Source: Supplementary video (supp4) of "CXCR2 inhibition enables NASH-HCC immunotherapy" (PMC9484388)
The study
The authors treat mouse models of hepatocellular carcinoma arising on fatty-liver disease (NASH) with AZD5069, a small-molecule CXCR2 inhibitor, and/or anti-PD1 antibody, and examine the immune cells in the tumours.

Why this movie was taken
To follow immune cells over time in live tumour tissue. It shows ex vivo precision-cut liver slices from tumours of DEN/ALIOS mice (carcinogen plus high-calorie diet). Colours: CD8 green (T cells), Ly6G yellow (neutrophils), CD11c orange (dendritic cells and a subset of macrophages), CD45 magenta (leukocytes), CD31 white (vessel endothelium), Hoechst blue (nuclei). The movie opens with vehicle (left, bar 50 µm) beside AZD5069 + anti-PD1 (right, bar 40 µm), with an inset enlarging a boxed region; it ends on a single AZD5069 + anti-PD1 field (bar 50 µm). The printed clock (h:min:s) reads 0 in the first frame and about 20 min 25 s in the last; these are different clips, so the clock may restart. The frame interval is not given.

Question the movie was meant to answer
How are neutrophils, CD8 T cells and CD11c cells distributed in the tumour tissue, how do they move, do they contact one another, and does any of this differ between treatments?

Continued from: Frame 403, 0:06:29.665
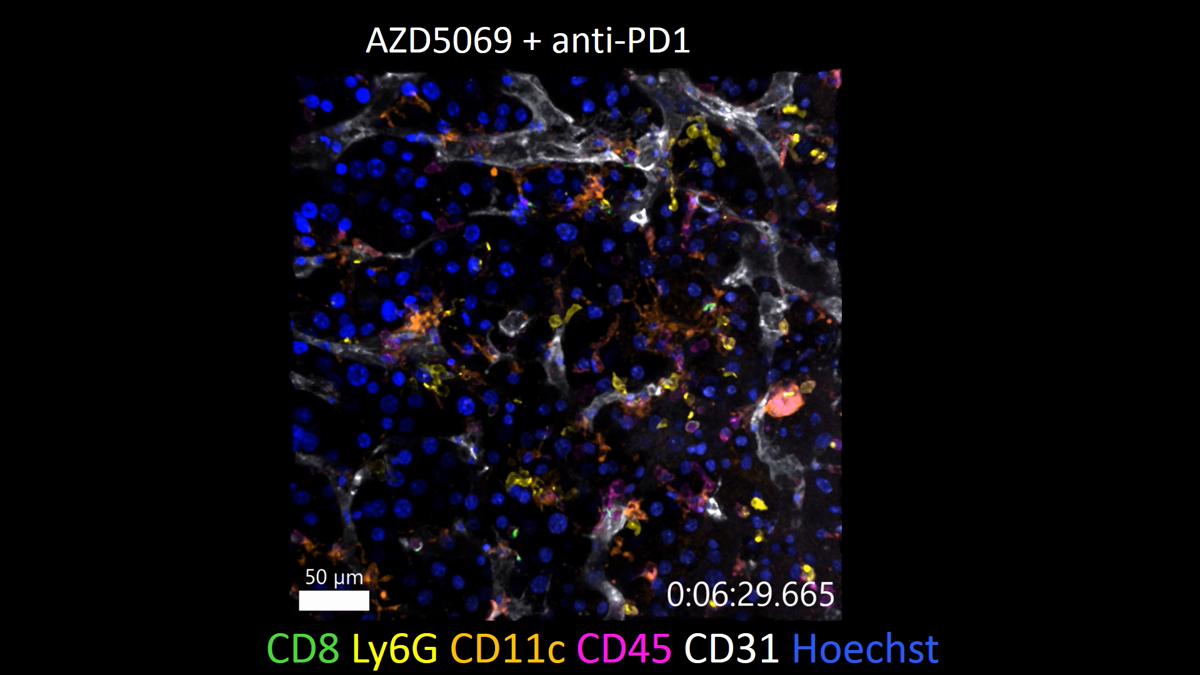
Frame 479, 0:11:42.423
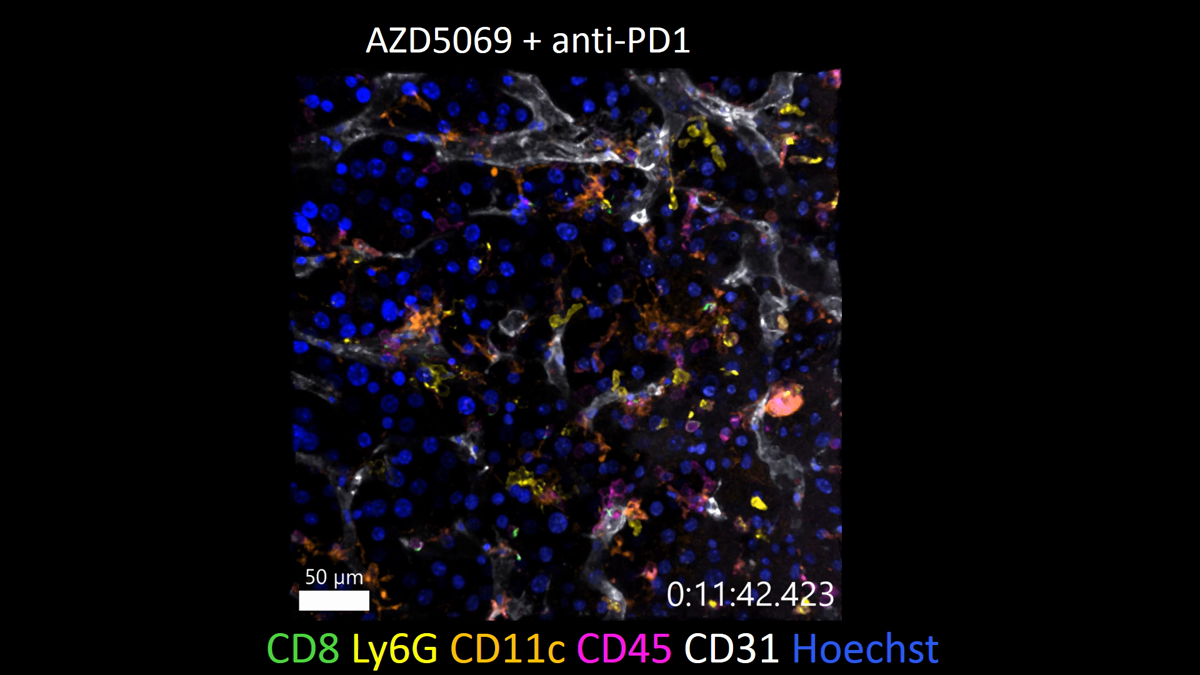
Neutrophils in this treated field now visit one another as well as crawl. The fast neutrophil, parked at the CD11c/CD45 strand, sends a thin Ly6G process to a neighbouring neutrophil by about 8 min 10 s. Its body appears to follow and overlap that neighbour by about 9 min 30 s, and a bright neutrophil is back at the strand by 11 min 42 s. This could be attraction between neutrophils or repeated search; identities are uncertain while the two overlap. The compact crawler below the large CD11c/CD45 body keeps going, about another 24 µm.

A neutrophil also presses closer onto the large CD11c/CD45 body. Its round Ly6G outline flattens over the body's upper edge in the first two to three minutes, then shrinks to a small rim by 11 min 42 s. Adhesion and spreading over a macrophage would fit, as would early uptake, but sliding out of the optical plane would look the same.

On the mid-field vessel, one neutrophil stays upright against CD31-lined endothelium, while the other moves about 8 µm toward the vessel's end. A bright neutrophil beyond it repeatedly elongates and shortens in place, and the one below fades, more likely by moving in depth than by dying. The CD8 cell stays beside the branched CD11c patch for almost 12 minutes, still not showing antigen recognition.

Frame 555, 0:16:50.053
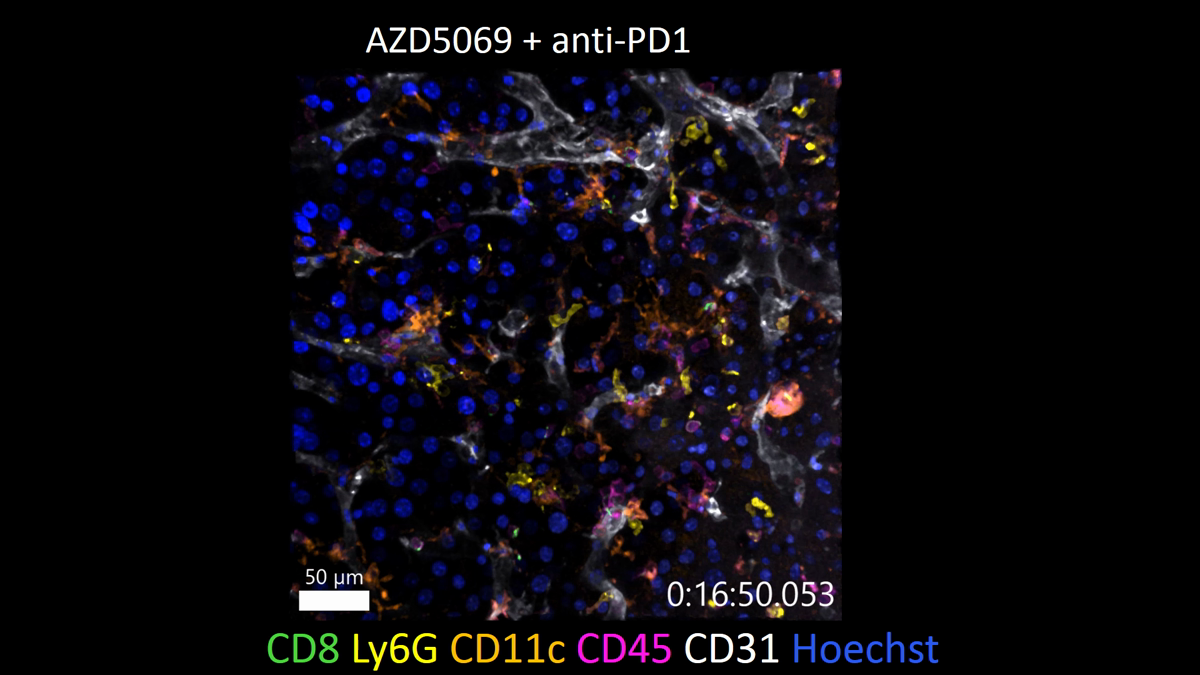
Several neutrophils in this treated field keep travelling while others remodel in place. One, with a bright Ly6G knob behind a dim front, crosses the tissue from near the mid-field vessel, about 22 µm at about 4 µm/min, and reaches CD45- and CD11c-positive cells beside the large body by 16 min 50 s. The neutrophil at the CD11c/CD45 strand again moves about 16 µm to the neighbour it visited before, and the compact crawler turns and goes on about 19 µm. Repeated approach to other leukocytes hints at local cues between them, but none is labelled.

On the large CD11c/CD45 body, a small Ly6G patch returns at the flank around 15 min and has largely gone by 16 min 50 s, while the central spot stays. The earlier near-disappearance was therefore not a completed uptake; a neutrophil shifting across the surface or through the optical plane fits better.

At the end of the mid-field vessel, the rounded neutrophil stretches upright within about three minutes, while its partner holds its place on the endothelium. Beside the branched CD11c patch, looped Ly6G outlines become small, bright profiles, through contraction, tilting or, unmarked here, death. The CD8 cell stays by the CD11c patch for nearly 17 minutes, which fits a stable contact but also an arrested T cell.

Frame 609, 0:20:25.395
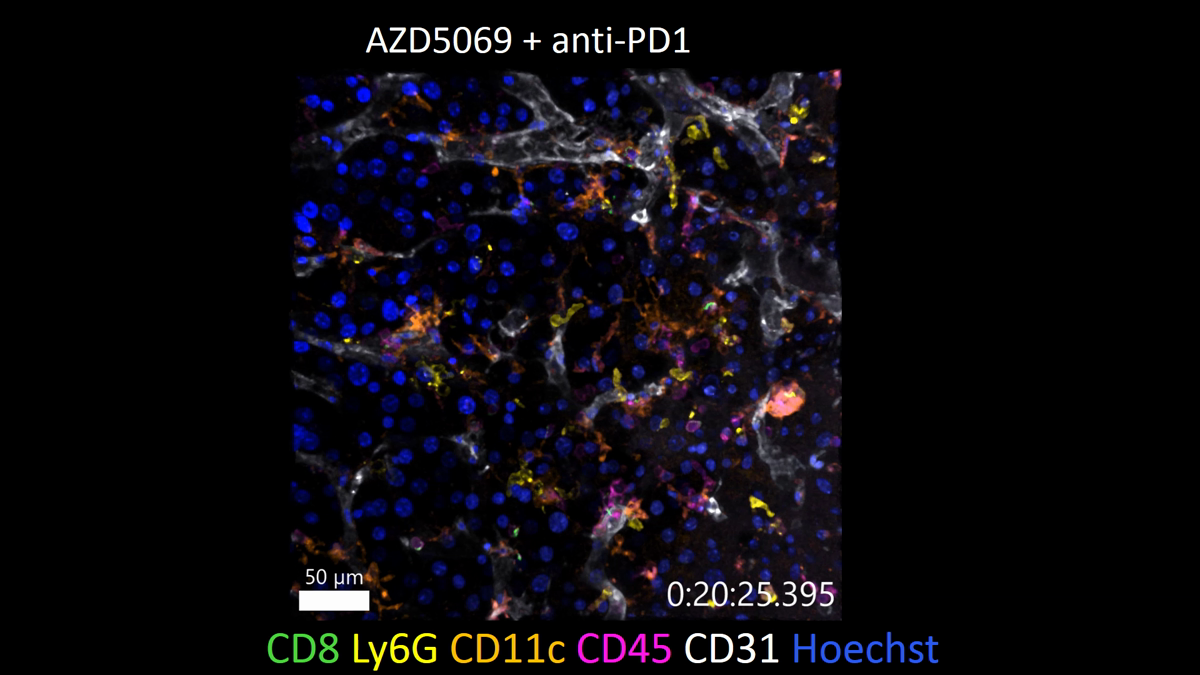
Neutrophils in this treated field stay mobile to the end, several of them moving toward other leukocytes. The one that shuttled between the CD11c/CD45 strand and a neighbour turns and crawls about 25 µm in roughly two minutes, ending against a third neutrophil beside the upper vessel. The one that reached the foot of the large CD11c/CD45 body goes about 15 µm further, in among CD45-positive cells. At the end of the mid-field vessel, the upright neutrophil rounds up within about 36 seconds, then flattens and turns sideways by about 20 min. This is probably contraction followed by protrusion along a new axis, while its partner stays upright on the endothelium. Beside the large upper vessels, the thin Ly6G tail becomes a thicker strip, so it was probably an elongated neutrophil rather than cell debris.

The large CD11c/CD45 body keeps small Ly6G patches to the end, so neither neutrophil release nor completed engulfment is established. The CD8 cell remains beside the branched CD11c patch beyond 20 minutes, consistent with durable contact, though antigen recognition and T-cell arrest remain unresolved.

Neutrophils thus stay present and motile under AZD5069 + anti-PD1 and meet CD11c cells, other leukocytes and one another. Without a matching vehicle field, this clip cannot show that treatment caused that behaviour.

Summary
These tumour slices contain immune cells living among tumour cells and CD31-lined vessels. Without circulation, the movie reports local behaviour rather than recruitment from blood. In the first treated field, a neutrophil and a CD8 T cell stayed in apparent contact for over 11 minutes. The neutrophil kept a stretched Ly6G tail past the T cell to about 6 min 30 s, lost it by about 7 min, and pushed out a process on its far side while keeping a narrow contact. The T cell shifted about 7 µm in all. This fits adhesion, actin protrusion and myosin contraction, none of which is labelled. Other neutrophils crawled, one about 30 µm in 2 min 49 s. Vehicle neutrophils moved less than 3 µm through 15 min 21 s.

In the second treated field, one neutrophil left a perivascular group and crawled about 75 µm in all by 6 min 30 s, then shuttled between a CD11c/CD45 strand and other neutrophils. Another crawled from near the mid-field vessel to CD45 and CD11c cells beside a large CD11c/CD45 body (11:42 to 20:25). Other neutrophils reshaped in place. CD11c cells stayed anchored, and CD8 cells kept their positions throughout.

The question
The movie answers partly. Distribution is clear within each field: vehicle neutrophils are sparse and CD8 cells rare, whereas the first treated field has scattered CD8 cells and a dense CD11c aggregate (both at 0:00). The second has neutrophils grouped near vessels and CD11c cells (0:56). Motility differs between these fields: vehicle neutrophils barely move, while several treated neutrophils crawl at about 3 to 12 µm/min and others stay put. CD8 and CD11c cells hardly move in either treated field. Neutrophil–CD8 apposition persists in the treated inset (0:00 to 11:10); the nearest vehicle pair is about 12 µm apart with a CD45-positive body between. One CD8 cell stays beside a CD11c patch to 20:25, and neutrophils meet CD11c cells and one another, though overlap in depth remains possible. Treatment effects are not established without replicate fields, matched vehicle imaging and single-drug arms; the still vehicle field could also reflect poorer slice health.

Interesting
First, neutrophils crawl despite CXCR2 inhibitor treatment. In mouse ear tumours, AZD5069 cut early neutrophil recruitment, slowed neutrophils inside the tumour only transiently and made their paths straighter, while untreated neutrophils in larger tumours became nearly sessile (PMC6603174). Remaining movement may use other receptors, such as FPR1, BLT1 or CXCR4, or the drug may have washed out of the slice. I am confident of the motion, not the cause. Adding AZD5069 and individual receptor blockers to matched slices, with 3D tracking and a viability dye, would test this.

Second, a neutrophil held a CD8 cell by a stretched Ly6G tail, then lost the tail and extended away without leaving. This could be an adhesive tether that conveys signals, or a rear end caught by chance; I am moderately sure of contact and unsure of function. Faster volumetric imaging, integrin blockade and a T-cell calcium reporter could separate these.

Third, the large CD11c/CD45 body kept changing Ly6G patches on it for 20 minutes, and a neutrophil crawled to cells beside it. It could be a macrophage sampling or engulfing neutrophils, but overlap or dying-cell staining would look similar; my confidence is low. F4/80, a death dye, a pH-sensitive neutrophil label and depth stacks would test uptake.

